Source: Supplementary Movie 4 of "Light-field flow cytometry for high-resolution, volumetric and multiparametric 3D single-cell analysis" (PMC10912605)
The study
The authors build an imaging flow cytometer on an epi-fluorescence microscope (100x, 1.45 NA oil objective). Cells travel through a microfluidic chip, focused into a narrow stream by faster side flows, and are excited by laser light, pulsed to limit motion blur. A microlens array can be used to record light-field images for 3D reconstruction.

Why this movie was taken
It is the ordinary wide-field recording of one of the test samples, without the light-field view; a separate movie shows light-field images of the same type of sample. The cells are blood cells from adult C57BL/6J mice, collected by cardiac puncture, stained with wheat germ agglutinin (membrane label), fixed in paraformaldehyde and suspended in PBS with EDTA. There is a single panel, labelled 'Wide field', with one fluorescence channel displayed in cyan; brighter means more membrane-label signal. The printed clock runs from 0.000 to 0.205 s over 42 frames, about 5 ms apart (200 frames per second). Scale bar 10 µm.

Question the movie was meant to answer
How do membrane-labelled blood cells appear in single wide-field images as they pass through the field of view?

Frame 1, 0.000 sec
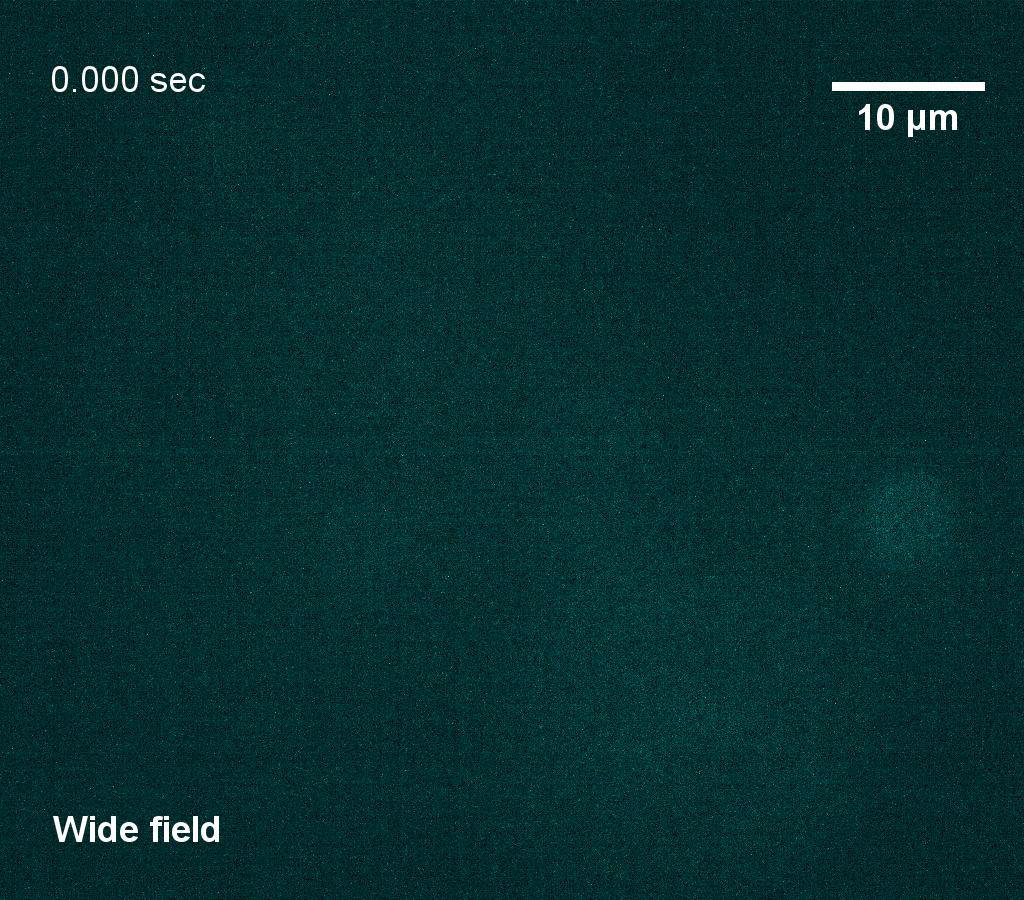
The system is mouse blood stopped in time: red cells, which vastly outnumber the rest in whole blood, along with white cells and platelets. Wheat germ agglutinin binds the sialic acid and N-acetylglucosamine of surface glycoproteins, so each cell carries label over its glycocalyx; in red cells the main target is known to be the heavily sialylated glycophorins. In life, the mouse red cell is a flexible, nucleus-free disc about 6 µm wide, whose spectrin-supported membrane bends through capillaries, while white cells are rounder and nucleated. Paraformaldehyde has cross-linked these cells, and EDTA removes the calcium that clotting and platelet adhesion need. Any movement will therefore be transport by the flow, and the test is how much of each cell's shape one wide-field image can capture.

At this moment the field is almost empty. One cell, about 6 µm across, shows as a faint, soft disc without a distinct membrane rim, which suggests that it lies outside the focal plane. Its size suits a red cell seen roughly face-on, but blur could enlarge it, so identity remains open. A broader, weaker haze nearby is probably label from a cell still farther out of focus. Direction of travel cannot yet be judged.

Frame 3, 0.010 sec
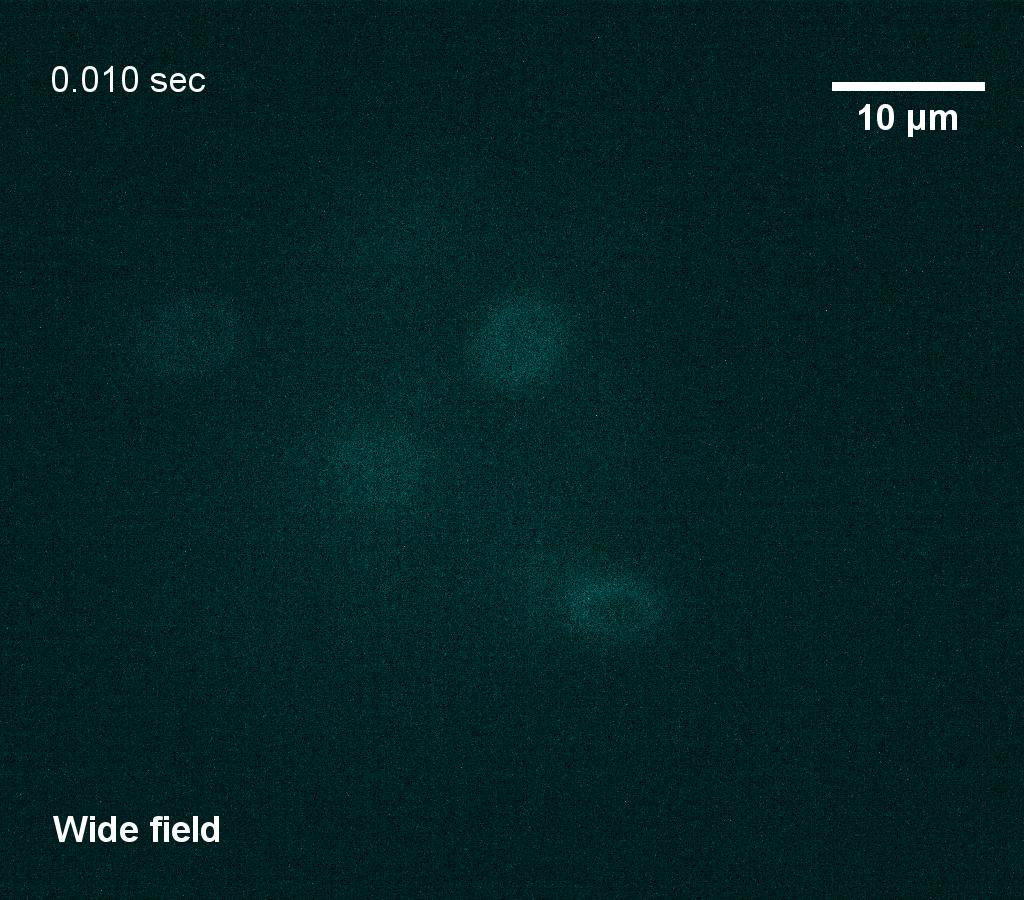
The flow is carrying a new set of cells through within milliseconds, each fixed in its own shape and caught at its own depth and tilt. The first cell has gone, and I cannot confidently match cells between these 5 ms exposures. A cell near the middle of this roughly 67 µm field needs only about 35 µm of travel to leave it, so replacement at every exposure asks for about 7 mm/s or more; direction cannot be read yet.

At 0.005 s one cell lay near focus, a circle about 6 µm wide with a thin bright rim. Wheat germ agglutinin labels the whole surface, but at the edge the membrane stands parallel to the light path, so more label stacks up there. Size and outline fit a face-on red cell, though a small lymphocyte is possible.

Now one of at least four cells shows an oval ring, about 6 by 4 µm, with a dim centre, probably a tilted biconcave red cell. The others blur into soft discs, so the stream evidently spans more depth than the objective focuses.

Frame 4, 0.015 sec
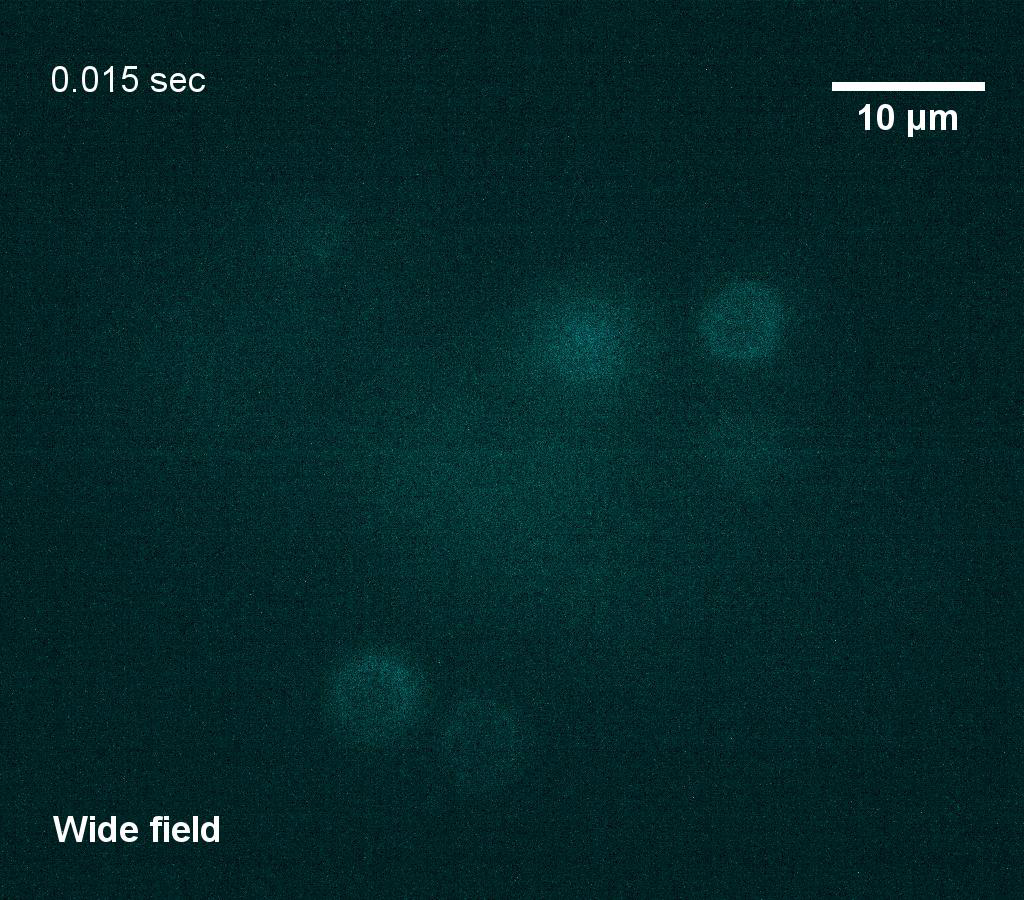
The flow has brought a denser group into view, at least five or six cells. One of them offers a first candidate for a cell seen twice: a faint, ringed cell 5 ms earlier and a clearer ringed cell now are similar in size and lie about 36–38 µm apart, which would mean roughly 7 mm/s along the channel. One pair alone does not prove the match or the direction. Two cells, including that one, show nearly round rings about 6 µm across, one with a fainter ringed neighbour, and these fit red cells seen roughly face-on.

I should soften my earlier reading of the oval ring: a surface label gives any closed shell a bright edge and dim centre, so a ring alone does not prove a biconcave dimple.

Another cell is brightest at its middle and fades outward, probably because it lies out of focus, though a tilted cell, overlapping cells or a white cell could look similar. The broad haze likely comes from cells much deeper or shallower. The neighbouring ringed cells remain distinguishable; red-cell stacking normally needs plasma proteins such as fibrinogen, but wheat germ agglutinin is multivalent and can itself bridge cells, so chance closeness is only the likelier reading.

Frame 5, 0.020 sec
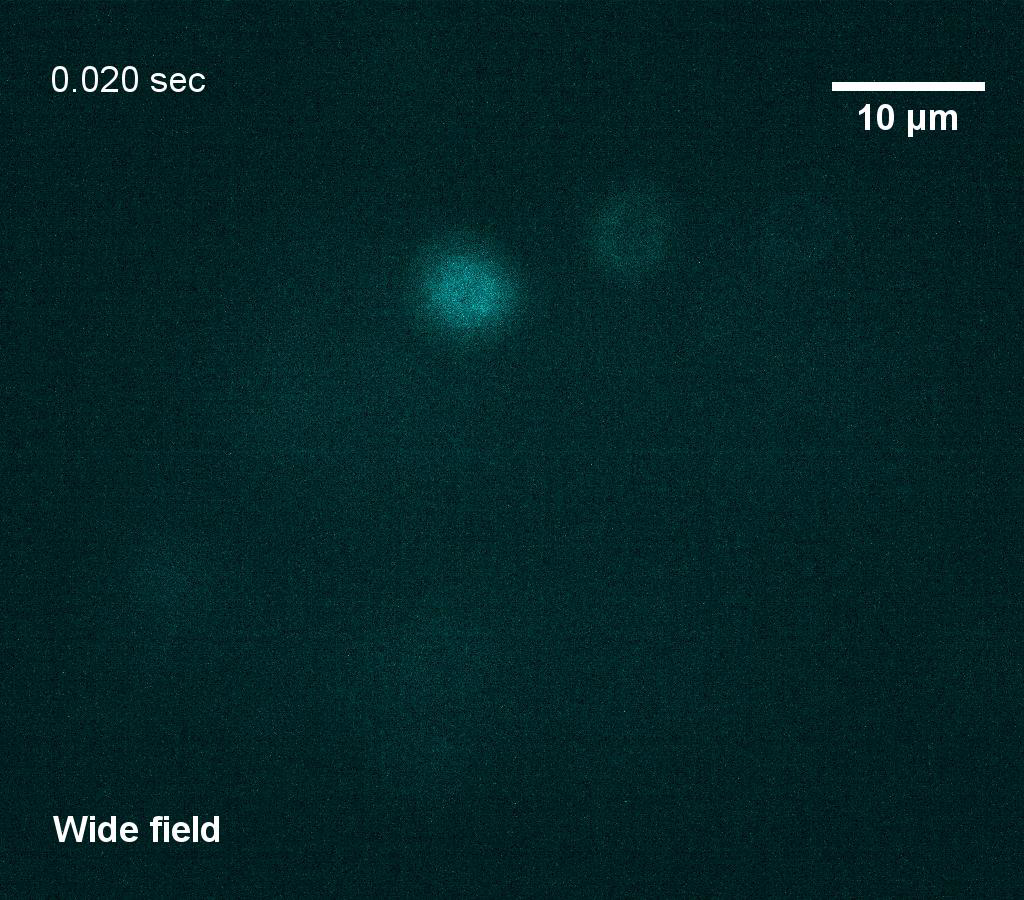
The stream has swapped its dense group for one with fewer cells near focus: two distinct cells, a third very faint ring, and several dim blurs, so the cells arrive at different depths as well as in uneven numbers. The two distinct cells sit roughly as far apart as the blurred cell and its ringed neighbour did 5 ms ago, but the lower ringed pair has no shifted counterpart, so I would not treat them as the same cells carried along.

One cell is clearly the brightest so far, a filled disc about 6 µm across with a soft halo, while the other is a faint ring of about 5–6 µm. The bright cell may carry more wheat germ agglutinin. White cells, with their folded, glycoprotein-rich surface, could do so, and a small lymphocyte would fit this size. A red cell focused on its upper or lower face, or more strongly lit, remains equally possible. The faint ring fits a red cell but does not prove one.

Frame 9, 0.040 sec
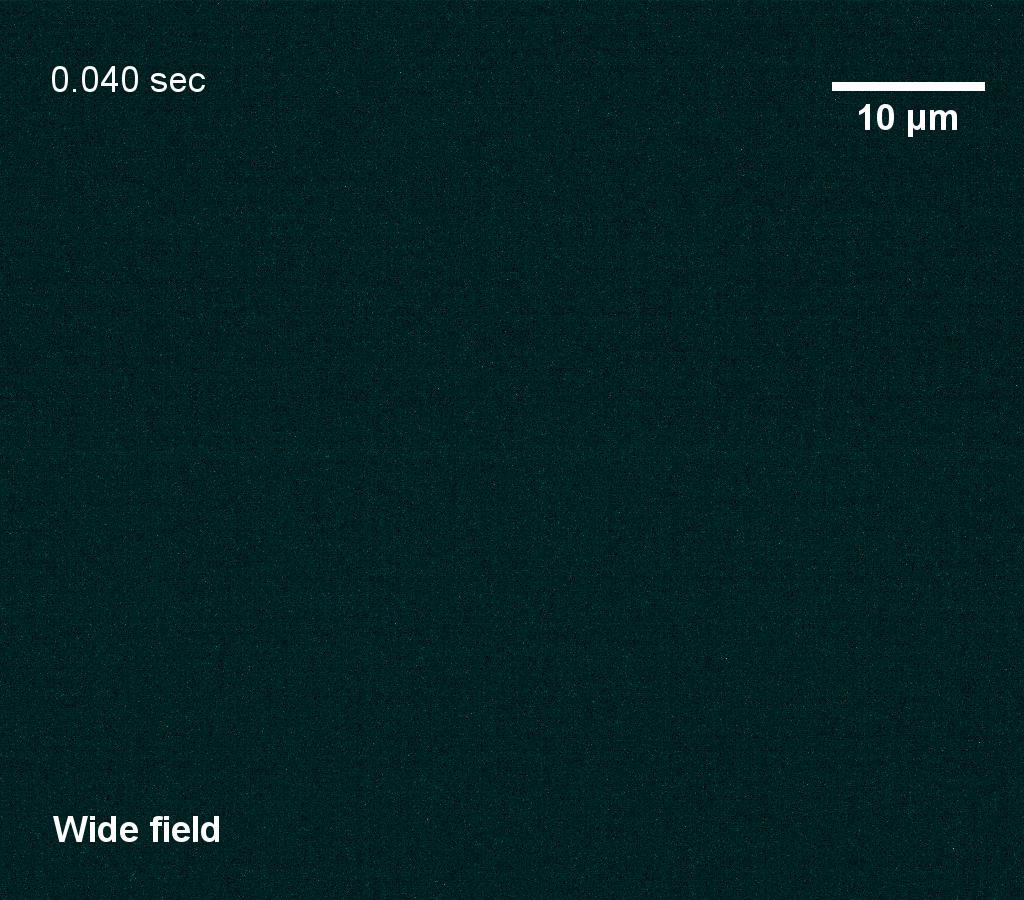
The stream first shows which way it runs, and then every cell is lost from view. At 0.025 s a blurred cell lies about 42 µm from where a similar faint blur lay 5 ms before, in the same sense along the channel as the ringed cell matched earlier. Two such pairs suggest a common flow of roughly 7–8 mm/s. Beside it passed a round cell about 6 µm wide, with a fine membrane rim and label across its face, which fits a red cell near focus or a small lymphocyte, and a broader, elongated blur, probably one tilted or two overlapping defocused cells.

From 0.030 to 0.040 s no cell is recognisable. The trace haze at 0.030 s repeats the previous cells in their old places and fades by 0.040 s, so it is residue from the earlier image; moving cells would have shifted. At these speeds the central cells could have left within 5 ms, but chance spacing would rarely leave three exposures empty after every earlier one held cells. Supply or excitation was probably interrupted. The background changes with the noise, so display scaling explains it.

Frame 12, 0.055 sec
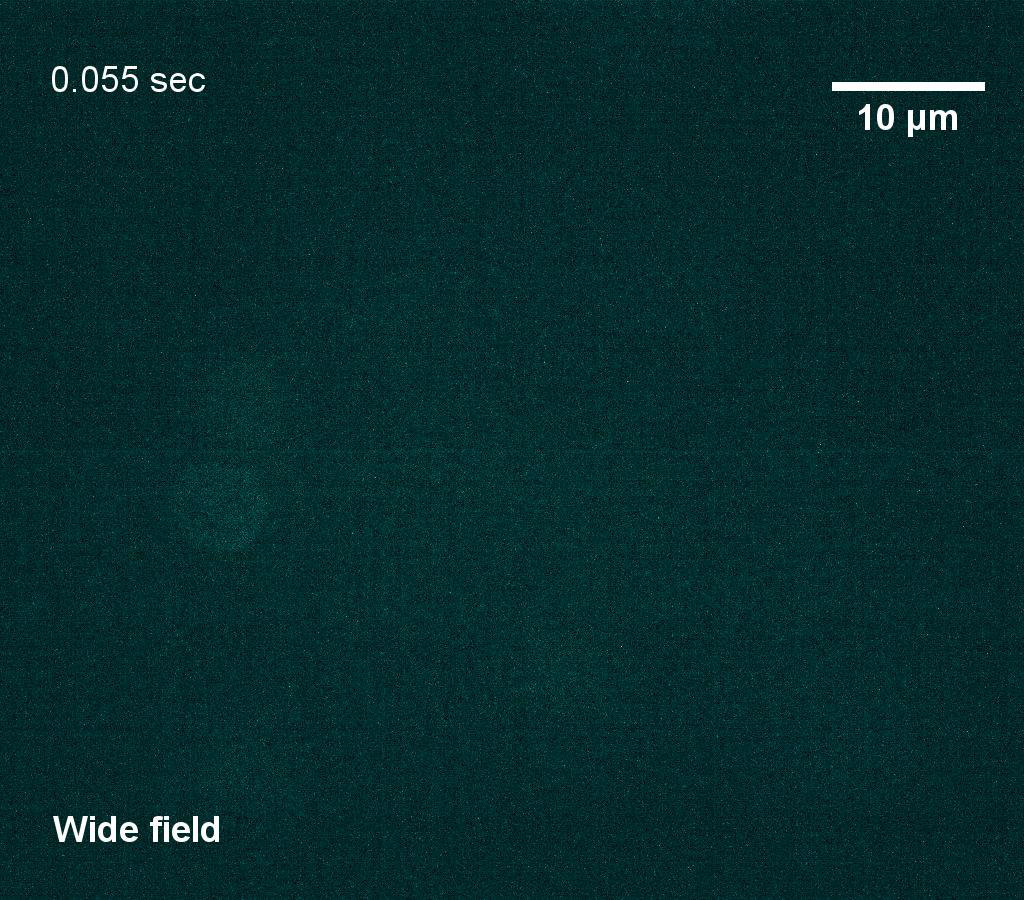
The stream is again visible, already carrying several cells in the first exposure after the gap. At 0.045 s a circular cell about 6 µm across passed close to focus, its wheat germ agglutinin label forming a nearly continuous rim plus weaker signal across the face, from membrane above and below. If it is a red cell, it is probably a flattened disc seen face-on: a mouse red cell holds only about 50 fL, so rounding up without swelling would shrink it to roughly 4.5 µm. A small lymphocyte also fits, since no nucleus is labelled. A similar-sized cell nearby was much dimmer though its outline was still visible, so lectin binding may differ between cells, but focus or uneven illumination could contribute.

At 0.050 s the flow had carried a faint disc from 0.045 s about 36 µm downstream, where it shows a weak outline; that is 7 mm/s, in the direction suggested before the gap. Another bright blur was cut by the edge of the field, and part of the central haze is residue of the bright ringed cell. Now a faint ringed cell about 6 µm wide passes below a hazier one.

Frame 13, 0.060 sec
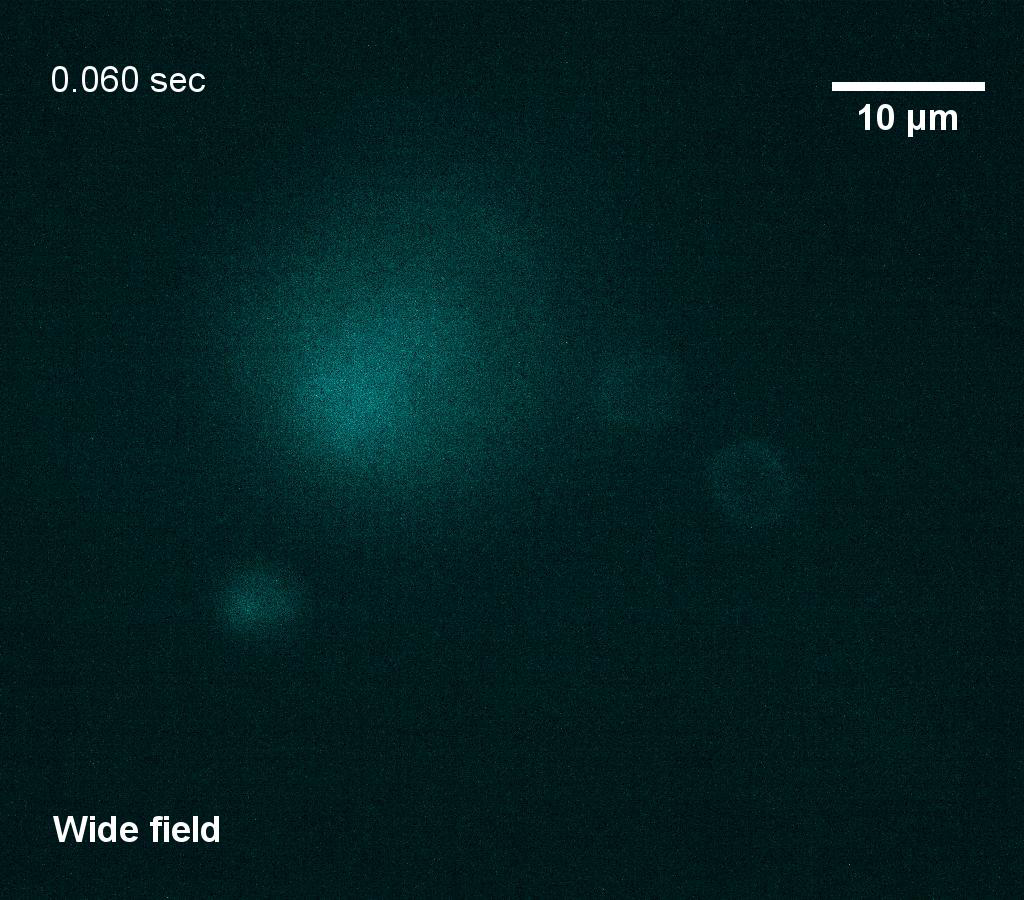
The stream has now brought in a source holding far more wheat germ agglutinin than its neighbours. Its glow spreads over about 20 µm, yet still outshines the two faint ringed cells beside it. Defocus spreads a cell's light without adding any, so this object probably carries much more label in total: perhaps a white cell, whose folded surface and internal glycoproteins (if fixation let the lectin in) can bind more, or a cluster. The glow should not be read as a 20 µm cell. Its brighter core, about 7 µm wide, sits off-centre, which favours at least two sources at different depths.

The two ringed cells, about 5–6 µm across, fit red cells near focus. The farther one is probably the faint ringed cell of 0.055 s, carried about 35 µm downstream (7 mm/s) and still ringed. A blurred, brighter disc of similar size could be a red cell, tilted or out of focus, or a small lymphocyte.

The even background and its noise dropped together as this bright source arrived, so each exposure is probably displayed on its own scale, and the background says nothing about the cells.

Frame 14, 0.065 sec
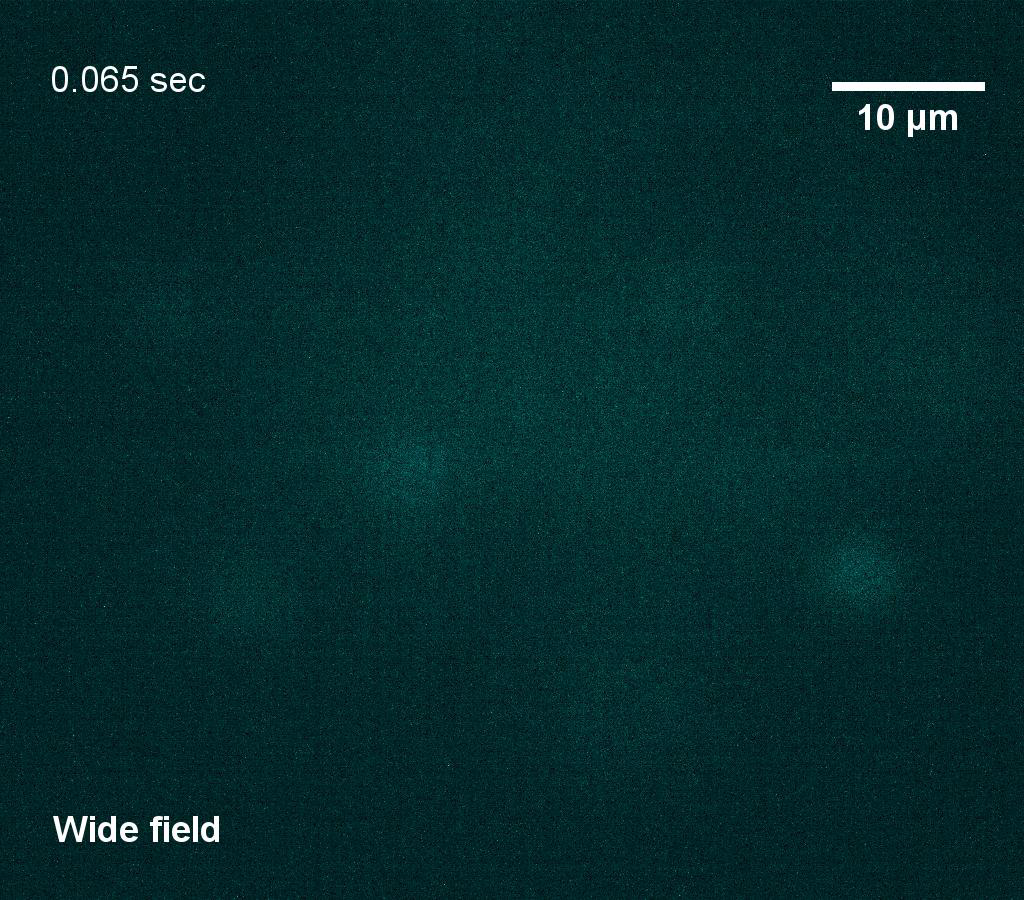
The flow has carried the strongly labelled source out of view, leaving several weaker cells, all apparently away from focus. One of them is probably the bright soft disc of 0.060 s: a similar disc now lies about 40 µm downstream, still brighter toward one side, which gives 8 mm/s. The same step is enough to take the strong source from the middle of the field to its dim margin. A fixed cell should not burst or shed its lectin that quickly, so transport is the sensible explanation.

This blurred disc moved a little farther in 5 ms than the near-focus rings did (35–36 µm). Cells at another depth in the channel may be travelling faster, as expected where flow is quicker away from a wall, but one blurred cell is weak evidence.

None of the cells shows a membrane rim, so red cells cannot be told from small lymphocytes here. A faint, featureless blur lies exactly where the bright disc lay 5 ms ago, at about an eighth of its strength. It matches the residue seen after earlier exposures, so it is probably that and not a cell stuck to the channel wall.

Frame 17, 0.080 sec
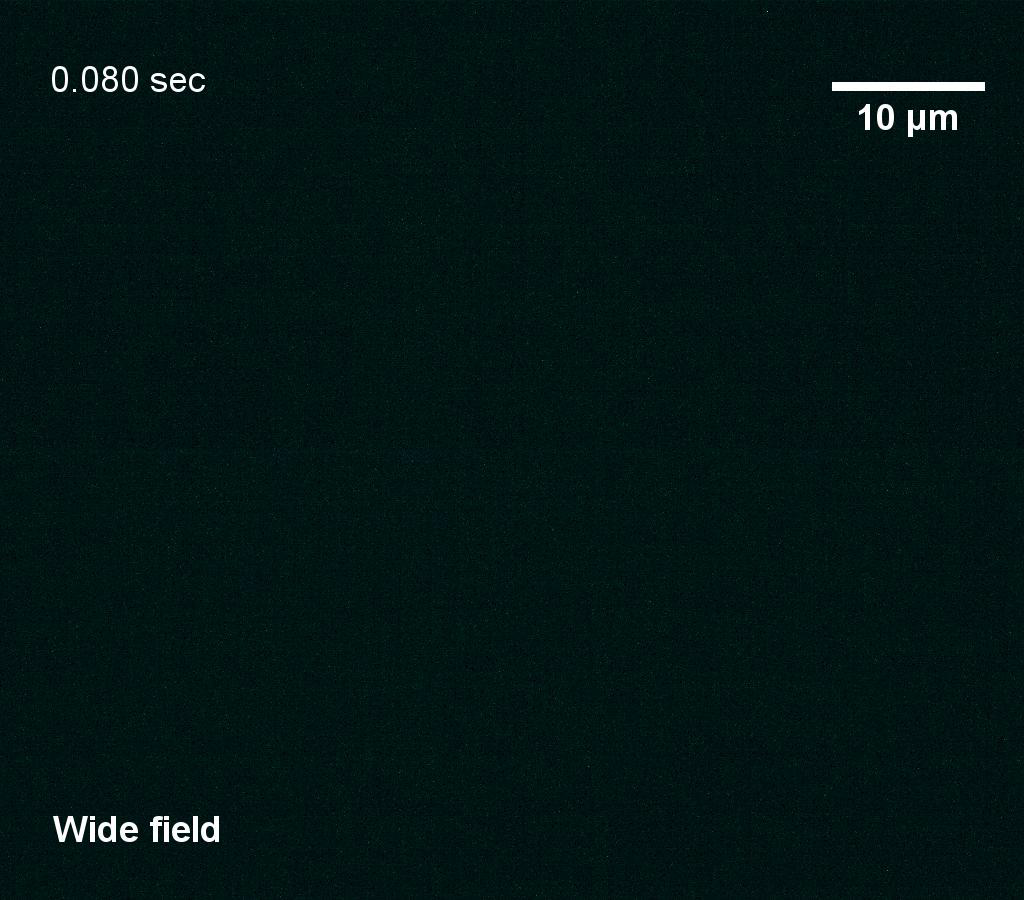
The stream delivered one more group of cells and then vanished from view again. At 0.070 s a round cell about 6 µm across passed near focus, with wheat germ agglutinin outlining its membrane and weaker label across its face. A face-on red cell is the likeliest identity, though a small lymphocyte fits too. At least three soft discs travelled with it at other depths.

At 0.075 s no cell is recognisable, and here transport alone is not enough. One clear soft disc at 0.070 s lay far upstream, and a 35–42 µm step would have left it well inside the field, where other cells carried that far have stayed visible. Nothing is there; only a faint residue of the old cells remains in their old places. An interruption of excitation or recording therefore fits better than a real gap between cells, and labelled cells may be passing unseen.

Now the field is empty and displayed much darker, but its noise fell equally and a single stray bright spot sets the scale, so the darkness is not evidence about the laser or the cells.

